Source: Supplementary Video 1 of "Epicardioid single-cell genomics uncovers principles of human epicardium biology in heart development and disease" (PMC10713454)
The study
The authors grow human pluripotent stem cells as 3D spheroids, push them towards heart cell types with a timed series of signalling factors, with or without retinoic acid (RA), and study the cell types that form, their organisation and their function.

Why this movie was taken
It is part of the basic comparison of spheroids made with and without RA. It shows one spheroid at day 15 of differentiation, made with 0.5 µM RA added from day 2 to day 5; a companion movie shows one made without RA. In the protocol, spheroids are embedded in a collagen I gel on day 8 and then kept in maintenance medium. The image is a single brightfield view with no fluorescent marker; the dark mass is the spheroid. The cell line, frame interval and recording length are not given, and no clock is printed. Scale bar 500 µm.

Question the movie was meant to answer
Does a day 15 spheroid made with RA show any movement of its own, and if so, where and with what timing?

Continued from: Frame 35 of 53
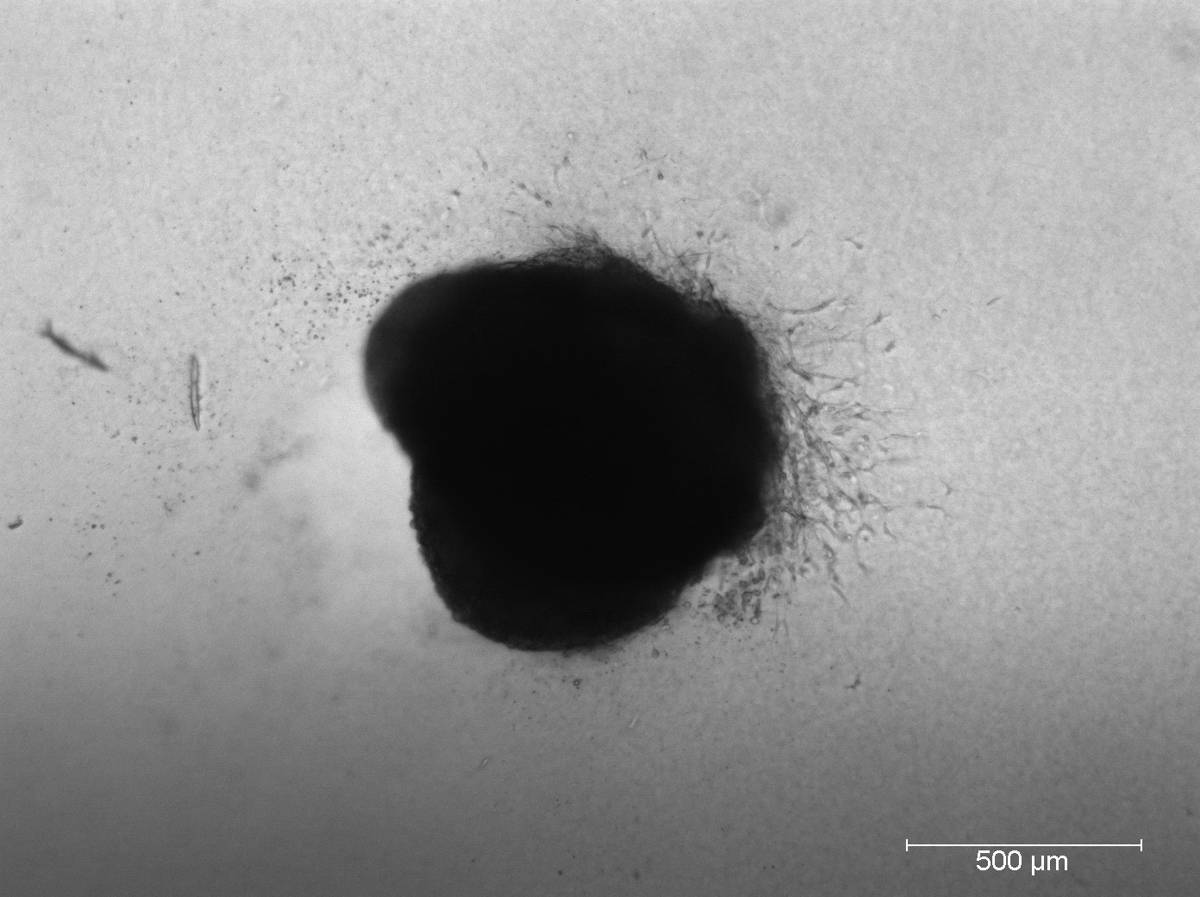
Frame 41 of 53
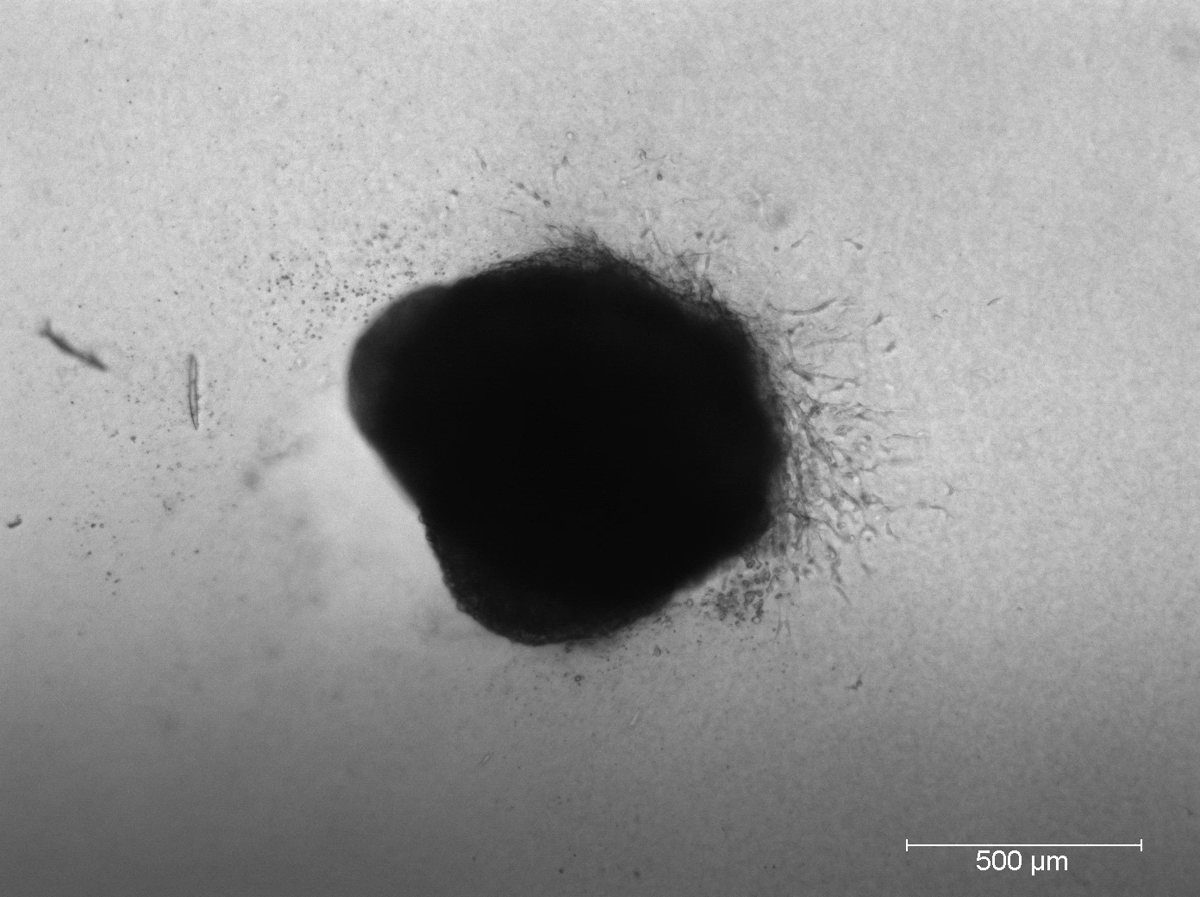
The heart muscle fires a fifth time. The first movement is already present in frame 40: the flank and lower margin have begun to shift by a few micrometres, about a tenth of their excursion, while the lobe is still at rest. By frame 41 the contraction is near full. The lobe has swung outward by roughly 35 µm, the flank has drawn inward by nearly 30 µm, the notch is straight, the shoulder dent returns and the lower margin has lifted by about 16 µm. The outgrowth side bulges, pushing the invading cells out by 5–6 µm. This undiminished, matching deformation suggests that the same coupled muscle is recruited on every beat, and the early frame agrees with the order seen before, with the main body leading the lobe.

Frame 40 catches only the very start of shortening, whereas frame 32, eight frames earlier, was mid-rise, so this interval is slightly longer than eight frames. That qualifies my suggestion of steadier pacemaking: the rhythm varies by a fraction of a frame to perhaps two, averaging just under nine frames over four intervals. Such variation probably reflects small differences in how fast the pacemaking cells drift back to threshold, which is common in immature human cardiomyocytes, but brightfield cannot show the cause.

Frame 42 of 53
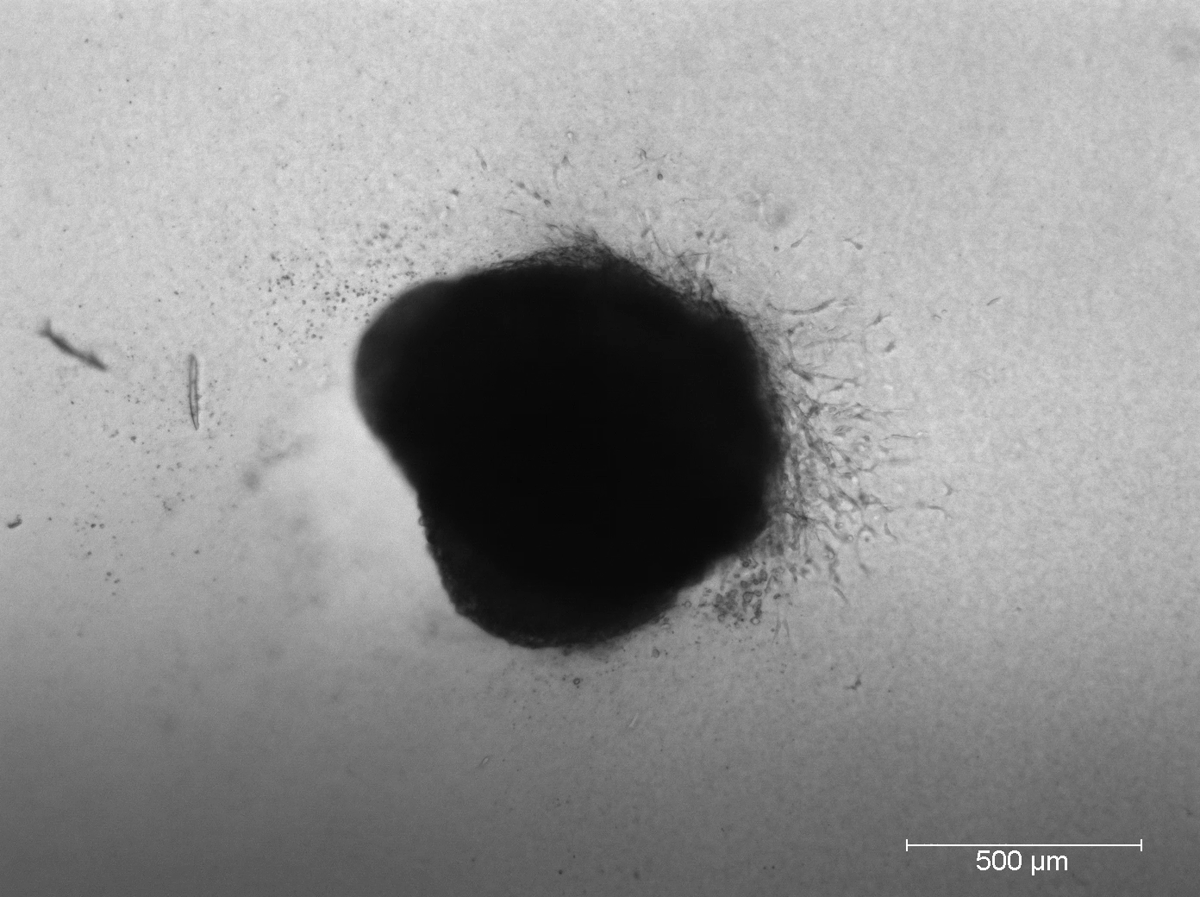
The heart muscle is already relaxing from its fifth beat, one frame after near-full contraction. The lobe margin withdraws by roughly 15 µm, a little under half its excursion, and the notch begins to reopen. The lower margin has released by about 10 µm, more than half of its lift, while the flank has moved outward by only about 6 µm. The shoulder rises by nearly 10 µm, shallowing its dent, as the lobe swings back, and the bulge beside the invading cells starts to subside. The lower margin again leads.

Frame 40 had already caught the start of this beat, so frame 41 probably sampled it later in its contracted phase than frames 6 or 16 sampled theirs. That explains why the first two beats held for another frame and this one did not, and no briefer contraction need be assumed.

Comparable relaxation at frames 34 and 42, with the lobe slightly less withdrawn in 42, gives an interval just over eight frames, so the lengthening I inferred at frame 41 was small.

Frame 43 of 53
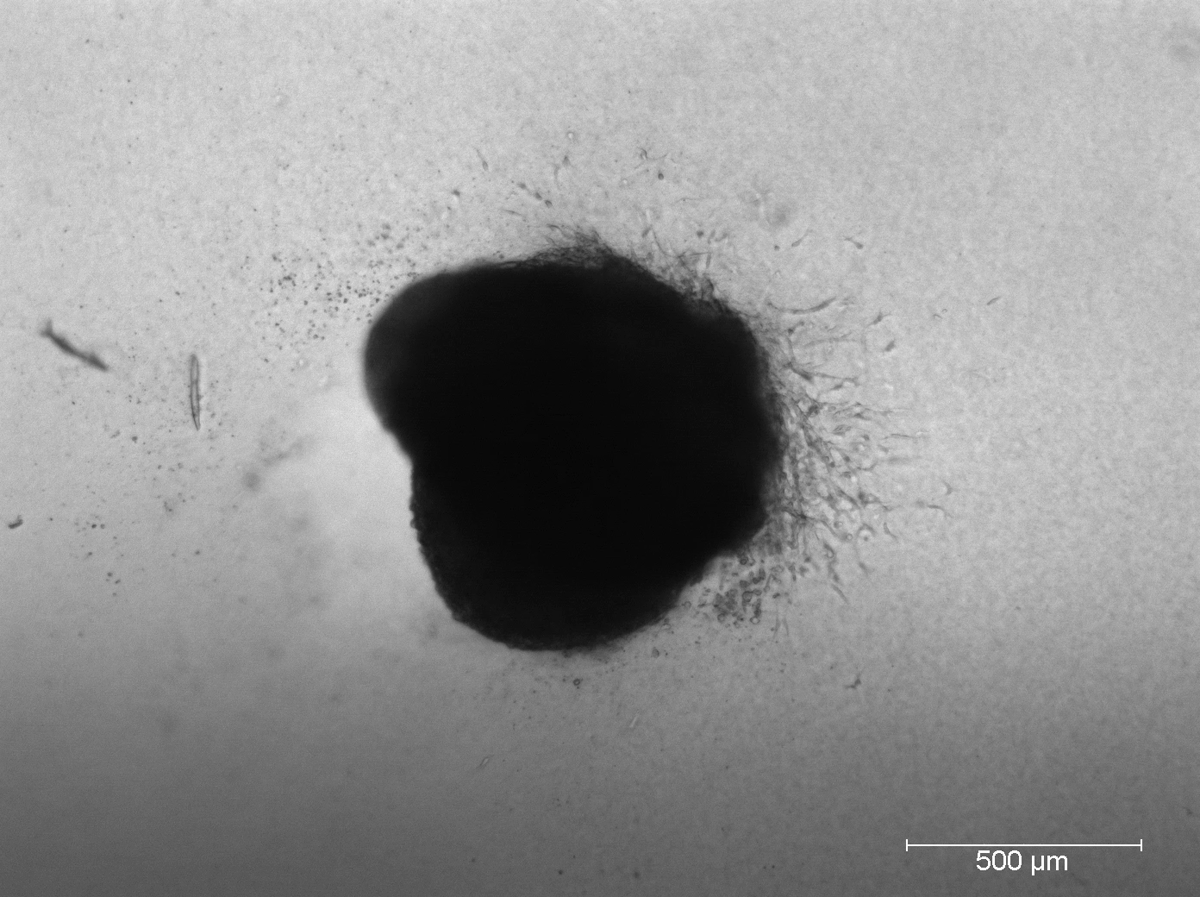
The heart muscle has nearly finished relaxing from its fifth beat. The lobe margin draws back by roughly another 20 µm, while the flank below it moves outward by nearly 20 µm and the notch sharpens. With the previous step, this recovers nearly all of the roughly 35 µm excursion. The bulge beside the invading cells also subsides, by up to about 10 µm.

The second step is at least as large as the first, so frame 42 probably caught relaxation early, before most cross-bridges had detached. Frames 40–43 span the beat from first movement to near-rest, much as frames 24–27 and 32–35 did, so this contraction was of ordinary length.

The notch's vertex also moves toward the lobe by roughly 70 µm, exposing more of the flank's textured surface. Surface landmarks on the flank spread apart by under a tenth between contraction and rest, as relaxing muscle would, but this is far too little to account for the newly visible stretch. Most of it is therefore uncovered as the lobe swings off the flank and the fold reopens.

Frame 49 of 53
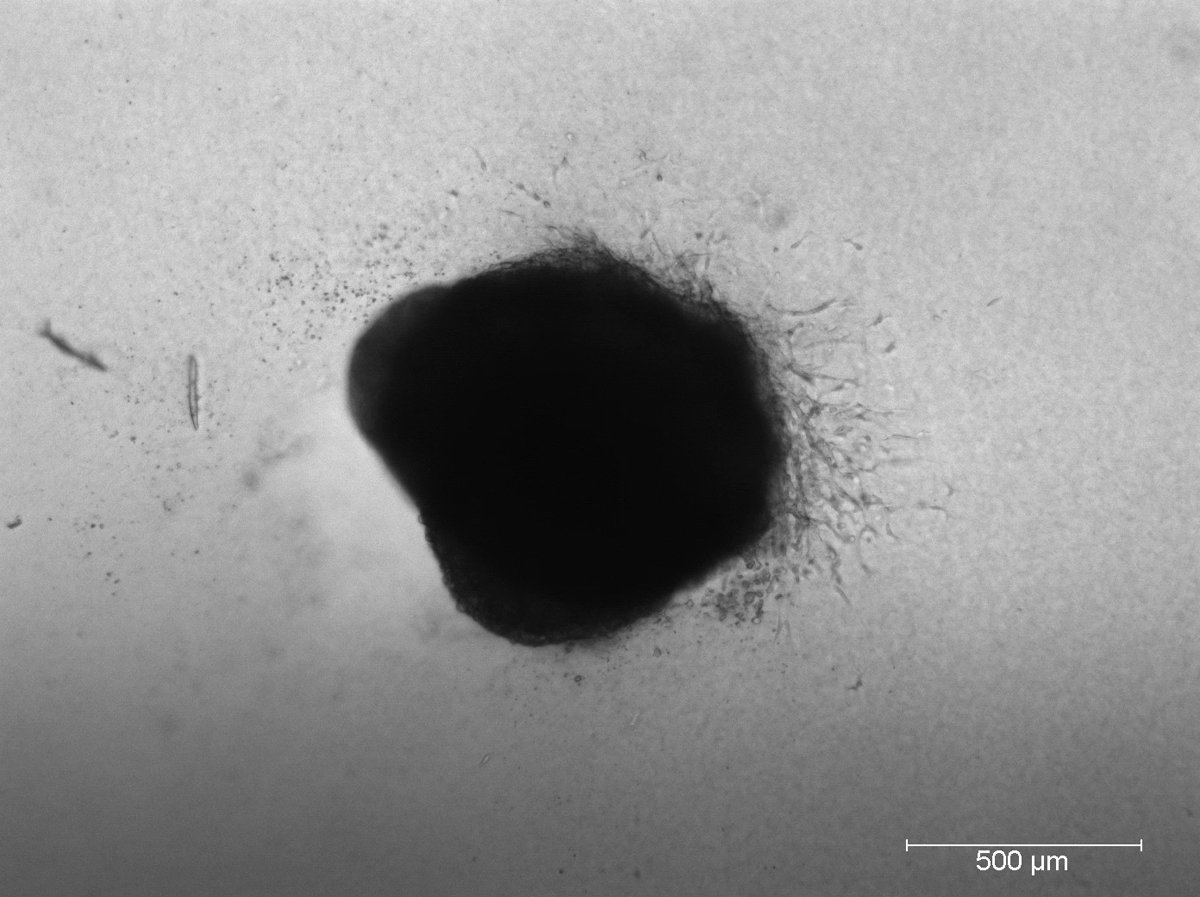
The heart muscle fires a sixth time, after holding near its resting outline from frame 43 through 48, so relaxation from the fifth beat was effectively complete by frame 43–44. At frame 49 the lobe swings outward by roughly 35 µm, the flank below it draws inward by nearly 30 µm, the shoulder dent returns and the lower margin lifts by about 15 µm. The outgrowth side bulges outward and the invading cells are again pushed by about 6 µm, so that side yields rather than holding still.

Frames 41 and 49 both show near-full contraction, but frame 40 had already begun to move whereas frame 48 is still at rest, so this interval is slightly over eight frames. Apart from the longer first interval, the rhythm has stayed between eight and nine frames, consistent with an intrinsic pacemaker that varies only modestly.

The notch's vertex shifts away from the lobe by about 100 µm, hiding much of the textured flank, the reverse of frame 43. Landmarks along the flank draw together by about 7–8%, which fits active shortening there, but most of the hidden surface is covered as the lobe swings over it.

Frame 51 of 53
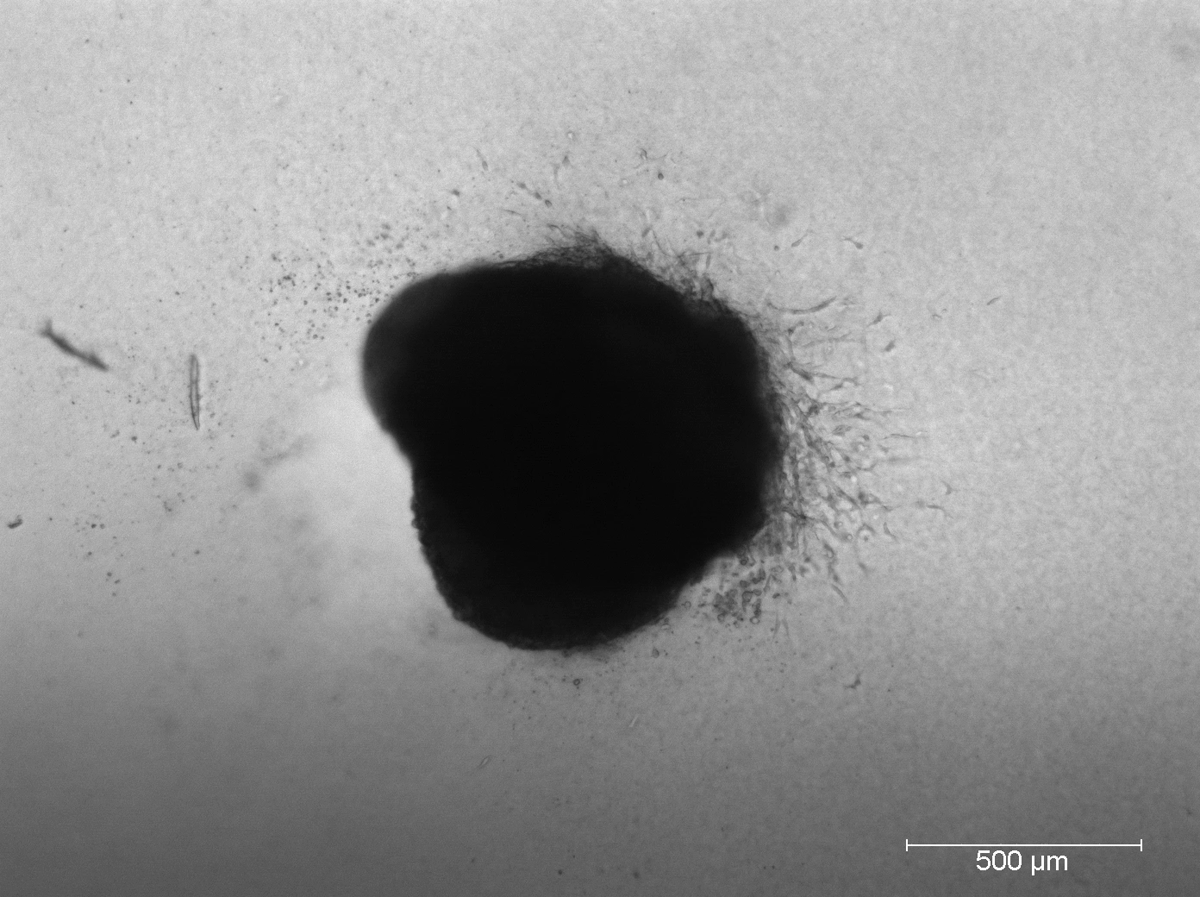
The heart muscle holds its sixth contraction for about one frame, then relaxes quickly. The lobe has withdrawn only a few micrometres by frame 50, when the lower margin nearest the outgrowth has already given back about a fifth of its lift. By frame 51 the lobe draws back by another 25 µm, the flank moves outward by roughly 20 µm and the notch vertex shifts back toward the lobe. This closely repeats frames 16–18. Since frame 42 was already relaxing but frame 50 had hardly begun, the last interval was probably slightly over eight frames, unless this beat held its force longer.

The margin beside the outgrowth also draws inward by roughly 10 µm, re-forming a dent that was filled during contraction. It bulges as the body shortens along its other axis, then recoils, and the adjoining cells and gel move back with it. This reversible push is the opposite of a tether being pulled tight. Relaxation appears nearly, but not certainly, complete.

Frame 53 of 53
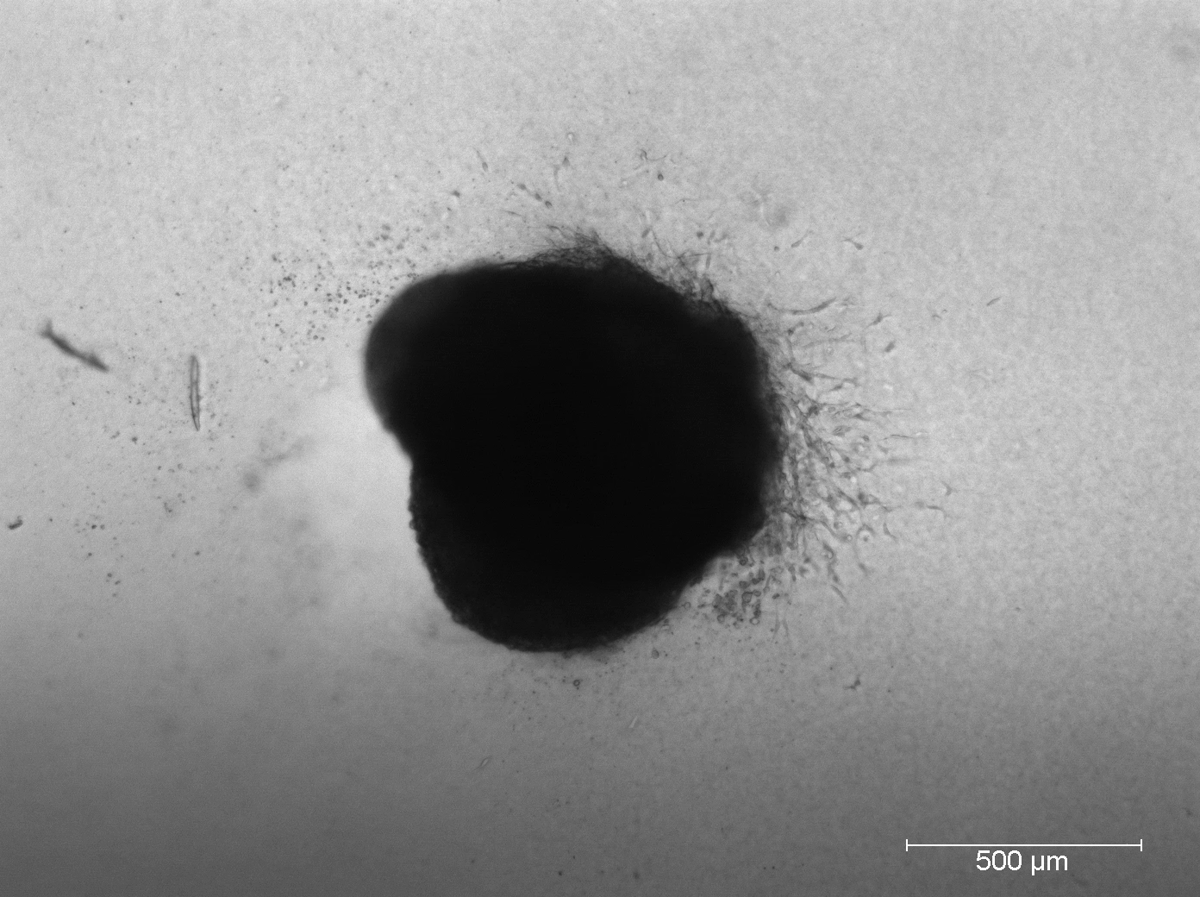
The heart muscle completes its relaxation from the sixth beat and the movie ends with it close to rest. The lobe margin draws back only another 5 µm or so and the flank below it eases outward by a similar amount, sharpening the notch. Most of this occurs by frame 52, with little change afterwards. This small tail resembles frame 19, and probably reflects the last cross-bridges detaching and viscous settling of the tissue and gel.

Across the movie, this RA-treated spheroid beats six times, with first movement at frames 6, 16, 24, 32, 40 and 49, about 8.6 frames apart on average. The same deformation recurs at similar size, with the lower margin leading, so coupled cardiomyocytes probably contract together under an intrinsic, slightly variable pacemaker. The invading cells are pushed outward by about 5 µm and return with each beat; they are not seen to contract or migrate in this window. The rate in beats per minute, the initiating site and the contribution of RA cannot be determined from this movie alone.

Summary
This RA-treated spheroid contains heart muscle that contracts repeatedly with no described stimulus. Six contractions are first seen at frames 6, 16, 24, 32, 40 and 49, with rest between them. Each time the flank draws inward by nearly 30 µm, the lower margin lifts by about 15–20 µm, and the notch straightens as the translucent lobe swings outward by about 35 µm and toward the flank (frame 41). The outgrowth side bulges outward by 10–15 µm. Silhouette area changes by less than 1%, so the body shortens along one axis and lengthens along the other. Shortening takes one or two frame steps; most relaxation follows within about three frames of onset (frames 18 and 27).

Probably, spontaneously depolarizing cardiomyocytes trigger action potentials that spread through gap junctions. Calcium then drives shortening, and its removal allows relaxation. The similar shape and size of every beat fits recruitment of the same coupled muscle, though neither voltage nor calcium is visible. The regions are not perfectly in step: the lower margin leads the lobe in shortening (frames 24 and 32) and in relaxing (frames 8 and 34).

The invading cells are pushed outward by about 5 µm with each beat and return. At frame 53 the lobe still lies about 6 µm beyond its frame 1 outline.

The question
Yes, the spheroid moves by itself: its outline deforms, and it pushes gel in opposite directions on its two sides. Compare rest at frame 1 with contraction at frame 41 and near-rest at frame 53. Movement is largest at the lobe, notch and flank, with smaller changes at the lower margin and outgrowth side. The location of the contracting muscle is answered only partly, since the opaque interior is hidden.

Onsets fall about 8–10 frames apart, averaging 8.6, so beating is rhythmic but slightly irregular. Beats per minute remain unknown without a frame interval. The companion spheroid made without RA also twitches, so beating does not require added RA. Its movements are smaller (about 10 µm at the margin) and more irregular (main twitches 9 to 32 frames apart), and few or no cells leave it. With one spheroid each and no known frame intervals, these differences cannot be credited to RA.

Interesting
First, the lobe does not inflate: its width behind the tip is nearly the same in contraction and rest, and it swings over the flank like a hinged unit. Muscle across the notch could pull it, or the reshaping body could carry it. Confidence is high for the swing and low for the cause. A central cavity is not typical of these spheroids in a published account (PMC12564065). Calcium imaging with optical sectioning and troponin staining would locate the active muscle.

Second, the lower margin's lead could mark an early-activated region, or reflect uneven stiffness. The order recurs, but the lead is under one frame, so confidence in an electrical cause is low. Fast voltage or calcium mapping would test it.

Third, elongated cells leave mainly the side opposite the mobile lobe. They may be epicardium-derived mesenchyme; collagen embedding may itself encourage outward migration (PMC12564065). That side is pushed outward on every beat, so it is neither still nor visibly tethered. WT1, TCF21 and vimentin staining, with long-term tracking under a myosin inhibitor such as blebbistatin, could test whether beating guides outgrowth.

Fourth, the lobe does not quite regain its first outline: a small offset appears after the first beat and grows slightly. Viscous recoil, lasting gel deformation or incomplete relaxation could explain it. Confidence is low because some gel particles also shift by a micrometre or two. Longer recordings with tracked gel beads, including a prolonged pause, would distinguish them.

